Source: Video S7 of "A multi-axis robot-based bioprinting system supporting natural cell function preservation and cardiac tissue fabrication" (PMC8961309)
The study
The authors turn a six-axis robotic arm into a bioprinter that deposits cells under an oil bath onto tubular vascular scaffolds, culture the printed tissue in a perfused bioreactor, and test how the cells behave afterwards.

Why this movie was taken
It is part of the test of printing two cell types together. Cardiomyocytes differentiated from H9 human embryonic stem cells (tdTomato, red) and human endothelial cells of the hCMEC/d3 line (eGFP, green) were mixed at 10:1 and printed onto a tubular scaffold, which was then perfused with medium containing angiogenic factors. The colours mark cell type only; they do not report calcium or activity. After a title card, three panels are shown side by side: cardiomyocytes (left), endothelial cells (middle), merge (right). The label reads day 3 post printing. Scale bars 50 µm. No clock is printed; the frame interval and playback speed are not stated.

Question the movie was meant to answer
Three days after printing, is there any movement in the mixed tissue, of what kind and in which cells, and how are the endothelial cells arranged among the cardiomyocytes?

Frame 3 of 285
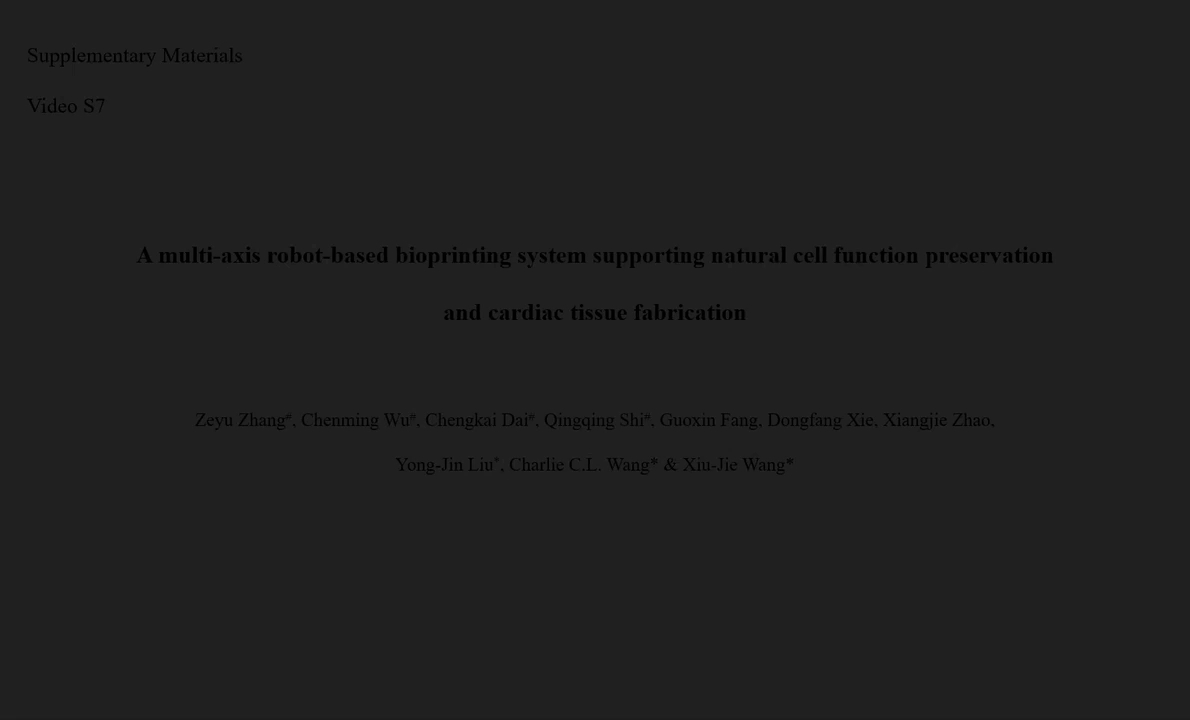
The system is a printed piece of young heart muscle with blood-vessel cells mixed in, about ten cardiomyocytes to each endothelial cell, laid on a tubular scaffold and perfused for three days. Cardiomyocytes derived from human embryonic stem cells are immature and typically beat without a pacemaker: their membranes depolarise spontaneously, calcium enters and triggers release from internal stores, and myosin pulls on actin until calcium is pumped away. Where gap junctions connect neighbours, the beat spreads and the tissue shortens together; adhesions pass that force to cells that cannot contract. The hCMEC/d3 endothelial cells, a brain microvascular line, have no sarcomeres, so rhythmic displacement of them would probably be passive. Given angiogenic factors, endothelial cells in other cultures elongate, migrate and join into cords, though three days is early for perfusable vessels.

The movie will test whether the cardiomyocytes contract after printing, whether they do so together, and whether the endothelial cells have linked up or remain scattered. Because tdTomato and eGFP report only identity, contraction must be read from movement, and perfusion or stage drift could also displace cells. The opening frame is only the title card, so the tissue's state, including whether it beats, is still unknown.

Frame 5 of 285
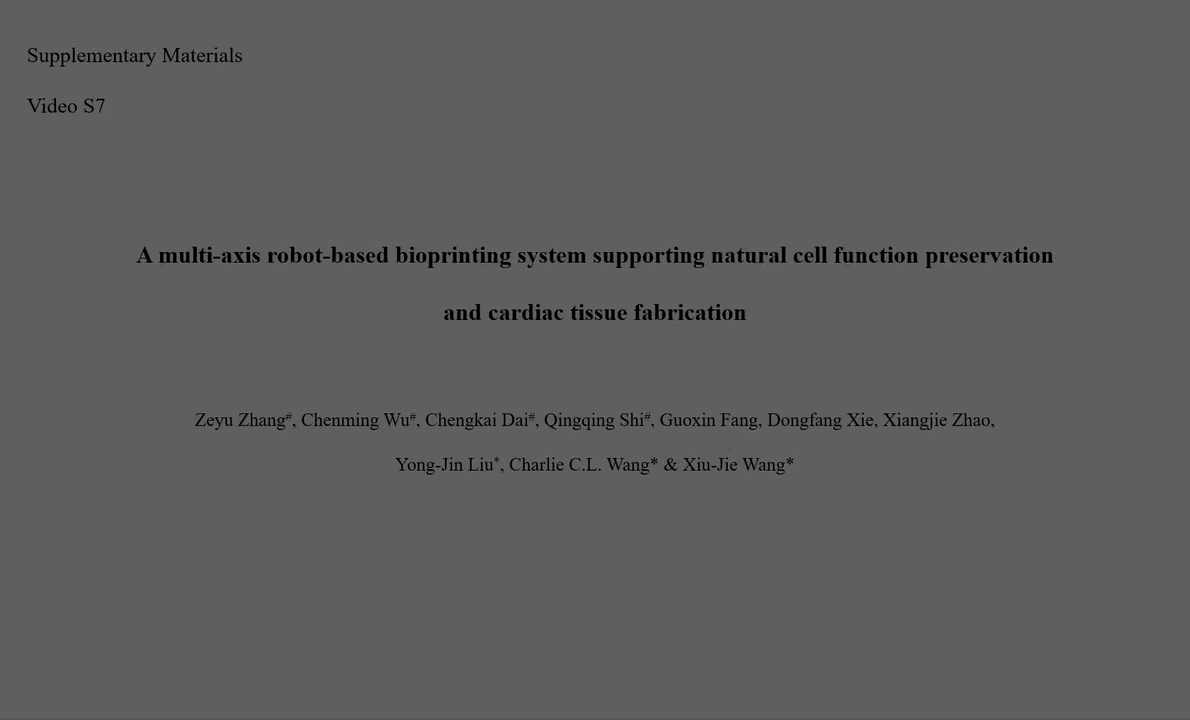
The printed tissue is still out of view, because the title card is only fading in, so these frames say nothing about whether the cardiomyocytes beat or how the endothelial cells are arranged. The brightening belongs to the video edit and reports no change in tdTomato or eGFP.

When the cells appear, the useful test will be whether the cardiomyocytes shorten and return to the same positions repeatedly. That would point to contraction, whereas a steady one-way shift would fit drift or flow better. Pulsatile perfusion could also move the tissue rhythmically, so local shortening between neighbouring cardiomyocytes would be stronger evidence than the whole field shifting as one.

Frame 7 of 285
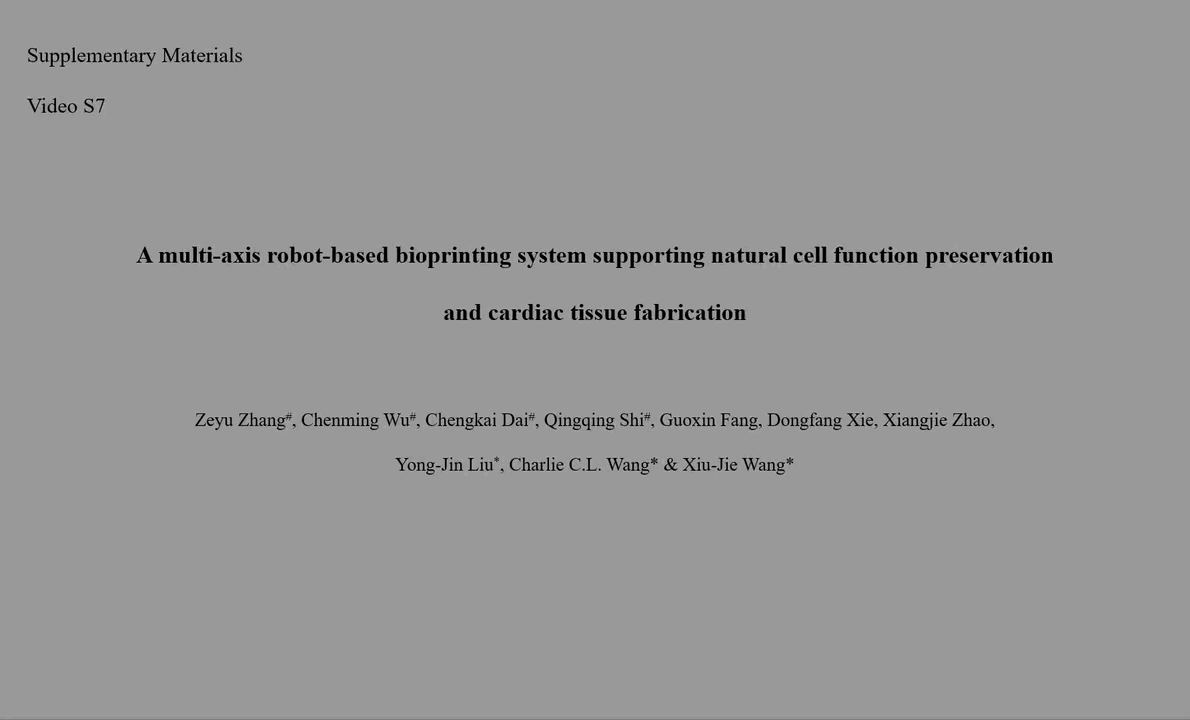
The printed tissue has still not come into view: these frames show only the title card still fading in, so they add no evidence about whether the cardiomyocytes beat or how the endothelial cells sit among them. No cell has been imaged yet, so the absence of movement here cannot be read as a quiet tissue.

One point matters for reading what follows. Because the playback speed is not stated, a beat rate counted from the movie would not be a physiological rate. The shape and spread of any movement would be more informative: whether neighbouring cardiomyocytes shorten in the same frame, which would suggest electrical coupling, or at separate moments, which would suggest patches still beating on their own.

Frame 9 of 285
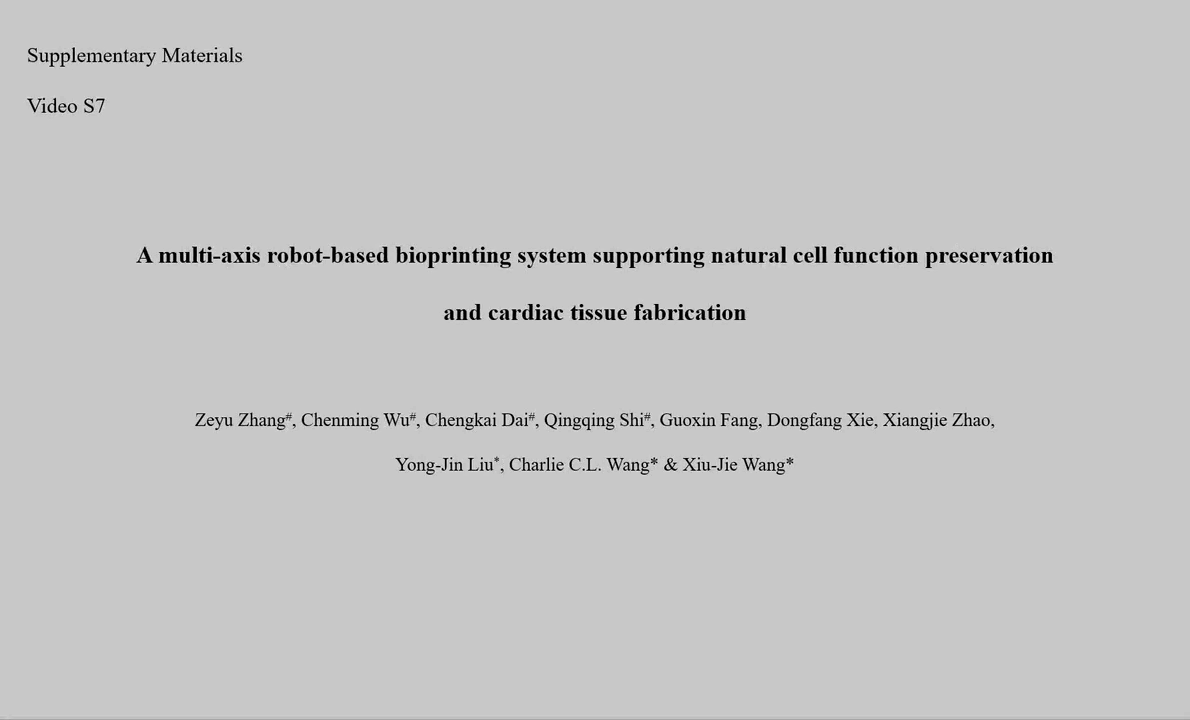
The printed tissue remains unseen, because the title card is still brightening, so neither beating of the cardiomyocytes nor the arrangement of the endothelial cells can be judged yet.

One expectation can be set before the tissue appears. With only one endothelial cell for every ten cardiomyocytes, random mixing alone would leave most endothelial cells isolated or in small groups. Long, continuous eGFP cords would therefore suggest that the cells had migrated and joined after printing, whereas scattered rounded cells would suggest they had stayed roughly where they were deposited. A single day-3 view could not prove either history.

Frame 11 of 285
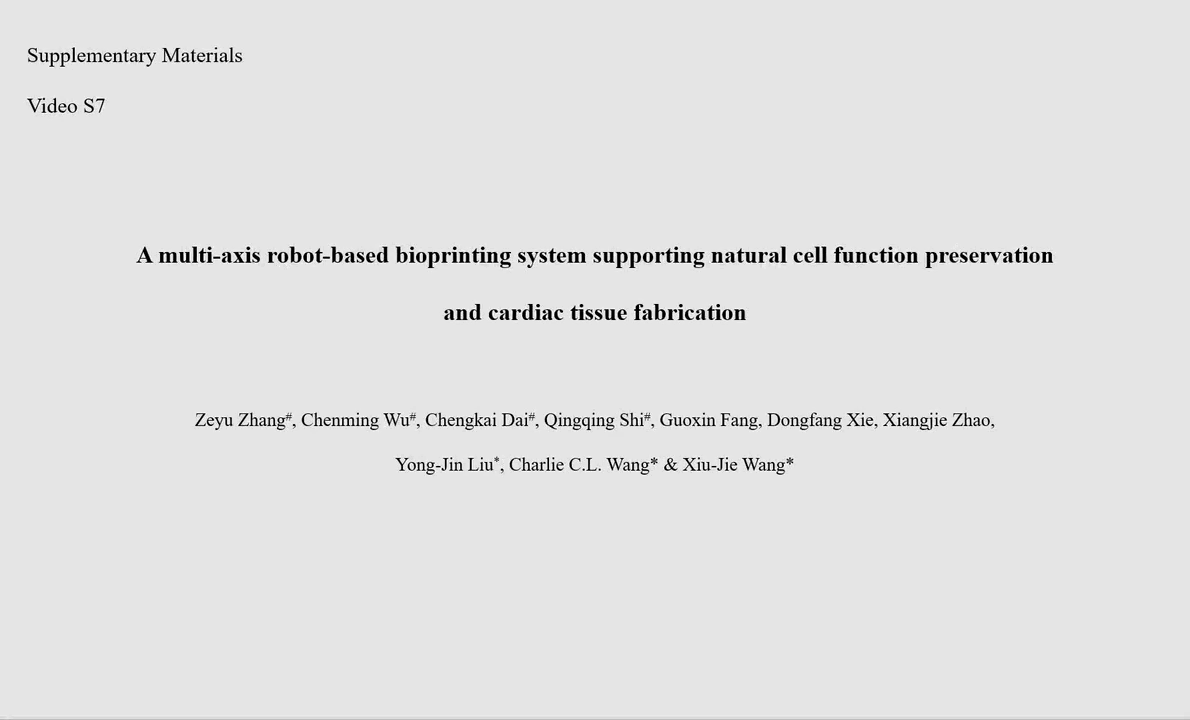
The printed tissue is still hidden behind the brightening title card, so these frames add nothing about whether the cardiomyocytes beat or where the endothelial cells lie.

One further caution can be set for the mixed panel. Cardiomyocytes and endothelial cells that move in the same frame would show mechanical linkage, through the shared matrix or direct adhesions, but not electrical coupling between the two cell types, since a contracting cardiomyocyte would drag an attached endothelial cell passively. The more telling pattern would be displacement that is largest within the cardiomyocytes and fades with distance into neighbouring endothelial cells. Equal displacement of every cell would instead leave perfusion or stage movement as a serious alternative.

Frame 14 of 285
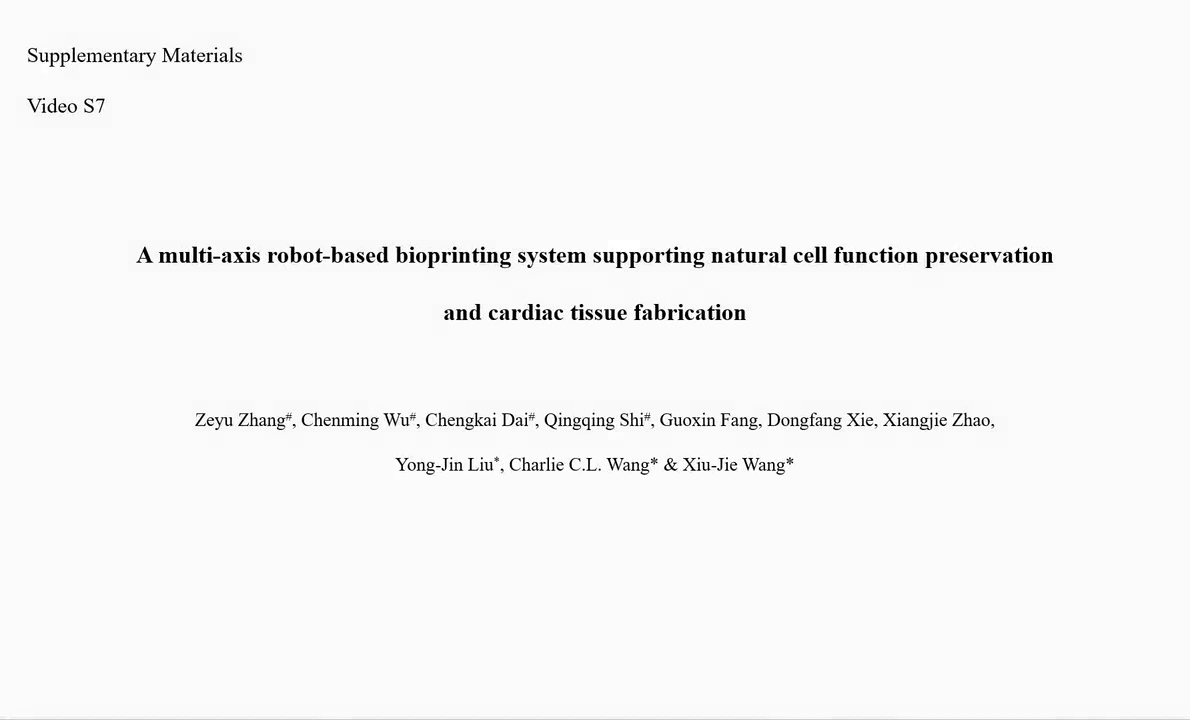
The printed tissue has not yet been shown: the title card has now reached nearly full brightness, and no cardiomyocyte or endothelial cell is in view, so whether the tissue beats and how its two cell types are arranged both remain open.

One more limit applies once the cells appear. A beat in immature cardiomyocytes has a quick shortening, while calcium is high and myosin cycles on actin, and usually a slower relaxation as pumps and exchangers clear the calcium. If the movie samples finely enough, that asymmetry would favour contraction over a smooth, symmetric sway from perfusion, though a pump can also deliver sharp pulses. If the cardiomyocytes stay still, that alone would not show they are dead or non-contractile, because slow-beating cells could rest through a short recording.

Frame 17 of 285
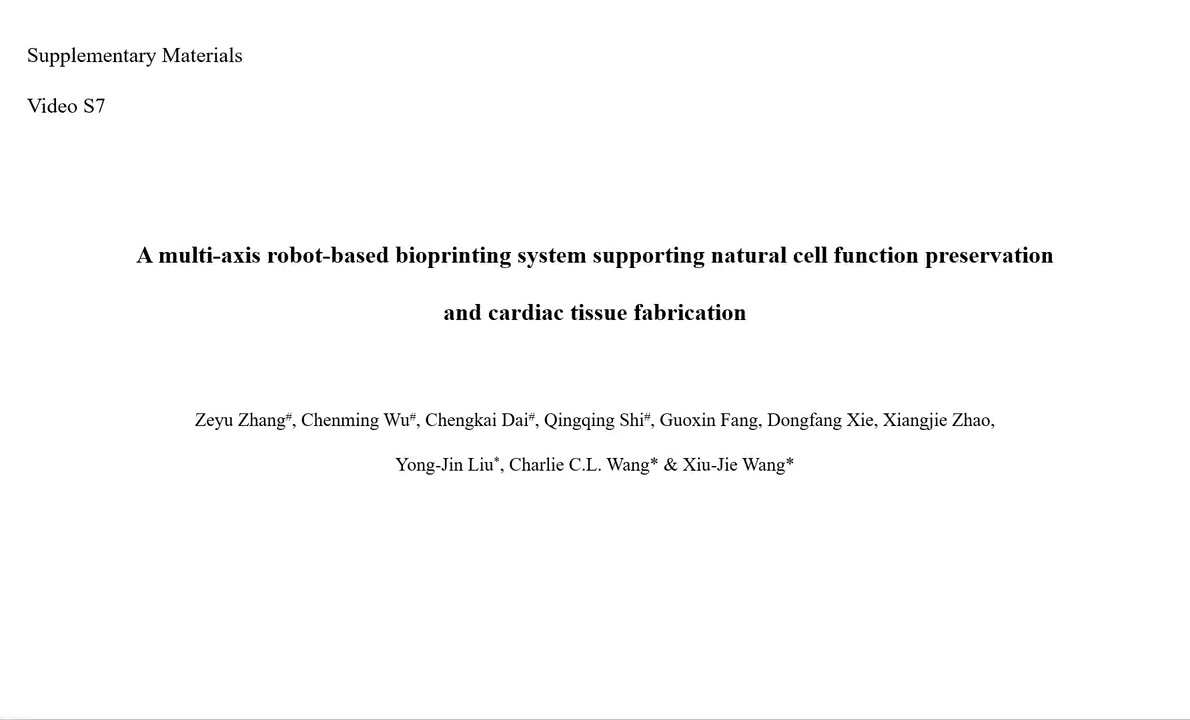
The printed tissue is still not in view: the title card has finished brightening and now holds steady, so these frames add no evidence about cardiomyocyte beating or endothelial arrangement.

One further point will matter when the three panels appear. They are described as the same tissue split by cell type, so the tdTomato and eGFP views are useful together only if they were recorded at the same moment. If the two channels were captured one after the other, a beating cardiomyocyte could move between exposures, and an apparent delay between it and a neighbouring endothelial cell might then come from the recording rather than from force passing slowly through the tissue. Fluorescence could also flicker as contracting cells thicken or leave the focal plane, so a brightness pulse would be weaker evidence of shortening than cell edges moving toward one another and returning.

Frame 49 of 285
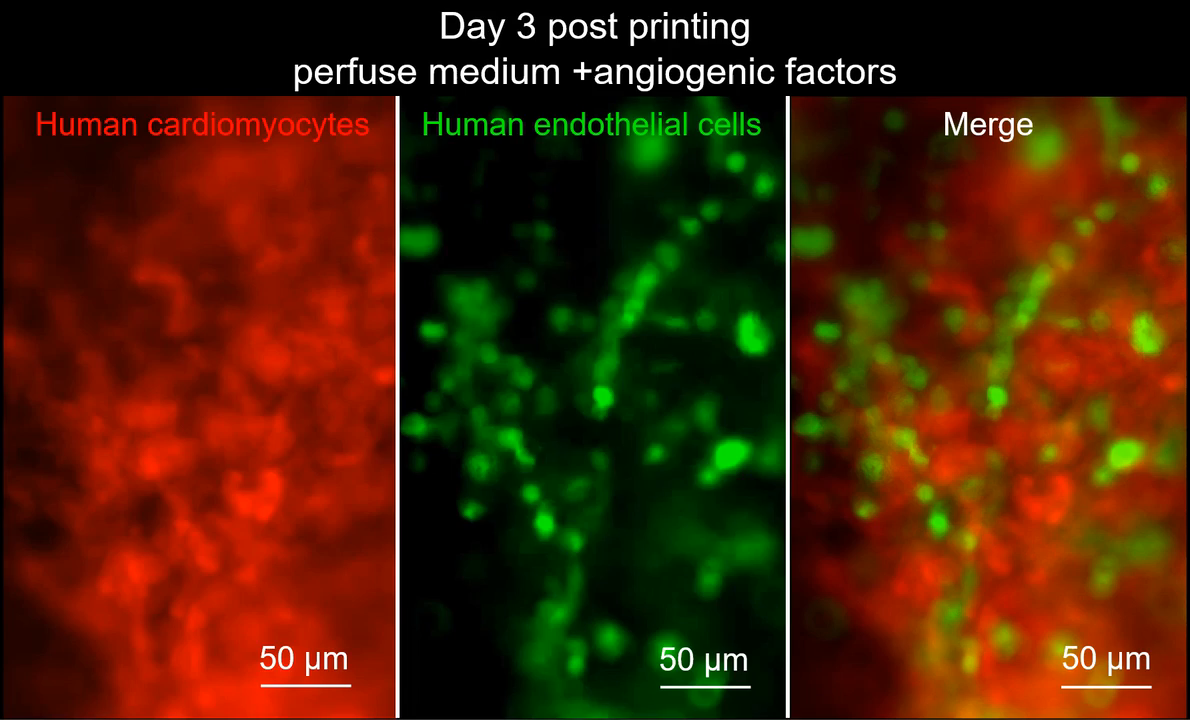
By day 3 the endothelial cells are partly organised among the cardiomyocytes: many remain single, rounded and about 10–15 µm across, but others touch in rows. One eGFP row runs for more than 100 µm, nearly continuous at one end and breaking into separate beads at the other, while a looser string lies nearby. Such alignment is more than I expected from random mixing at 10:1. Under angiogenic factors, cells probably migrated and adhered into early cords, though settling along a groove or a printed strand could also line them up. The beaded outline suggests incomplete spreading, and no lumen can be made out.

The tdTomato cardiomyocytes form a dense, almost continuous mass with poorly resolved borders, so contact is plausible but gap-junction coupling cannot be seen. Where the two markers overlap, cells may simply lie at different depths. With only one view of the tissue so far, beating remains untested.

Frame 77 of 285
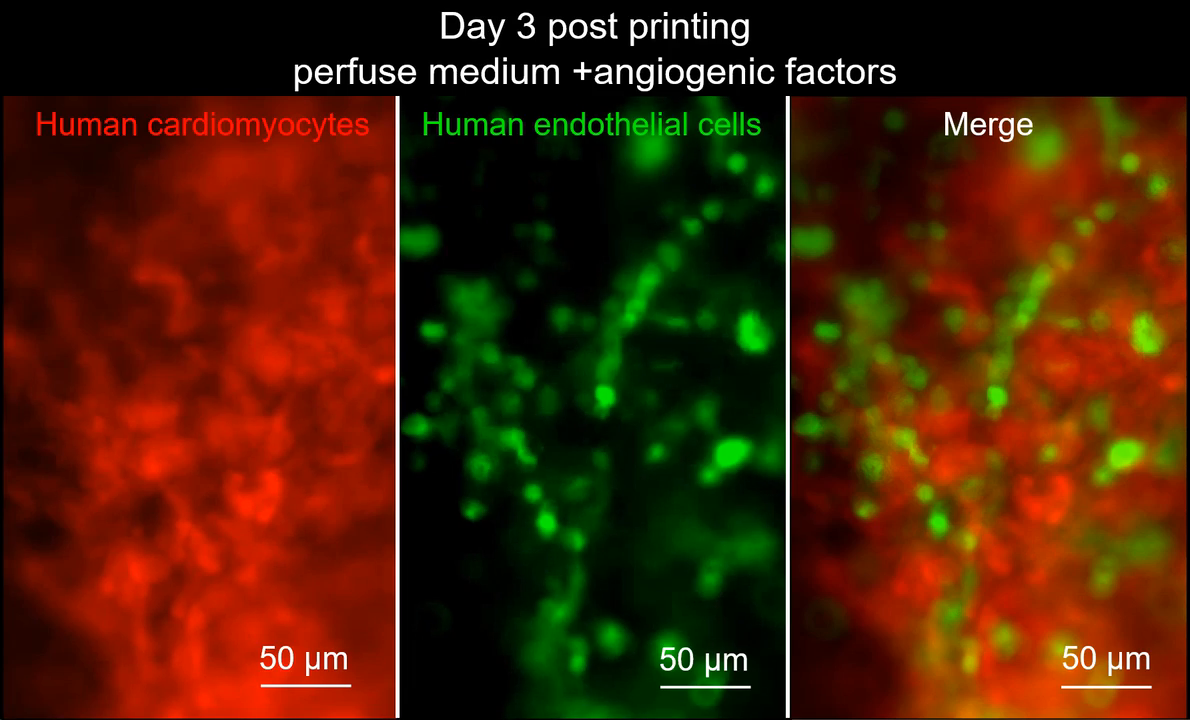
The cardiomyocytes beat. From about frame 54 the tdTomato mass makes a stroke: cells below the dark gap, on the side facing the curved bright cluster, swing 1–1.5 µm toward it, hold for a few frames and then slide back more slowly. The cluster moves only about 0.7 µm, so the distance between them shortens, while the distance to the almost stationary dim margin of the tissue widens. Shortening beside stretching is what myosin pulling within a connected sheet would produce; a pulse of perfusion moving the field bodily would not, although flow cannot be excluded outright.

The eGFP endothelial cells make a similar stroke, but later, from about frames 66–70. The row and the small chain below it move about 1.2 µm toward the large bright clusters, which also move, by about 1 µm but in another direction, along the tissue toward the row's far end. These cells have no sarcomeres and keep their neighbours, so they are probably carried. The delay between the two cell types cannot be taken as force travelling slowly, because the views may not have been recorded together, and the merge is a still image.

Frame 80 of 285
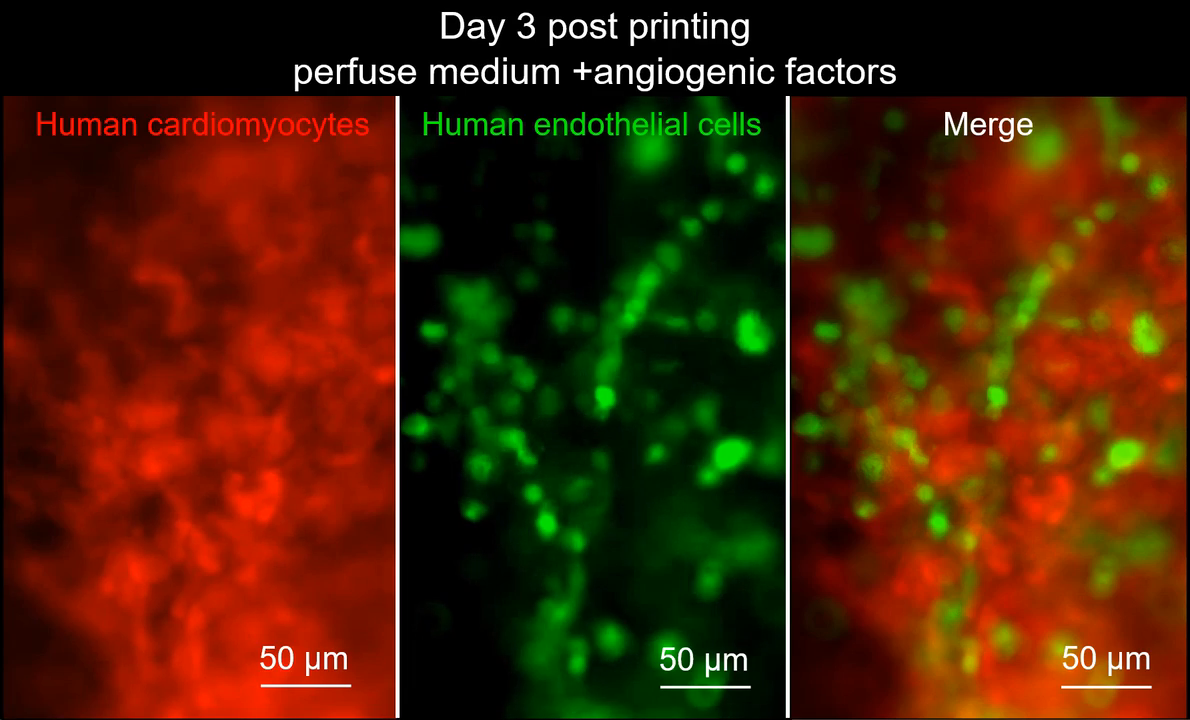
The tissue is relaxing rather than resting. The large bright endothelial clusters have started back by about 0.4–0.6 µm. The row's middle and far end also begin to ease, while the small chain below it stays displaced toward the clusters. Different parts of the sheet therefore seem to let go at slightly different moments, although video compression releases movement in small jumps, so the order is uncertain.

The tdTomato cardiomyocytes keep drifting back from their stroke by 0.1–0.3 µm over these few frames. That slow return fits calcium being pumped away and myosin releasing actin, with stretched matrix pulling the cells home; isolated human stem-cell cardiomyocytes also relax more slowly than they contract (PMC3984432). The endothelial cells keep their contacts, as expected if they ride passively on the muscle.

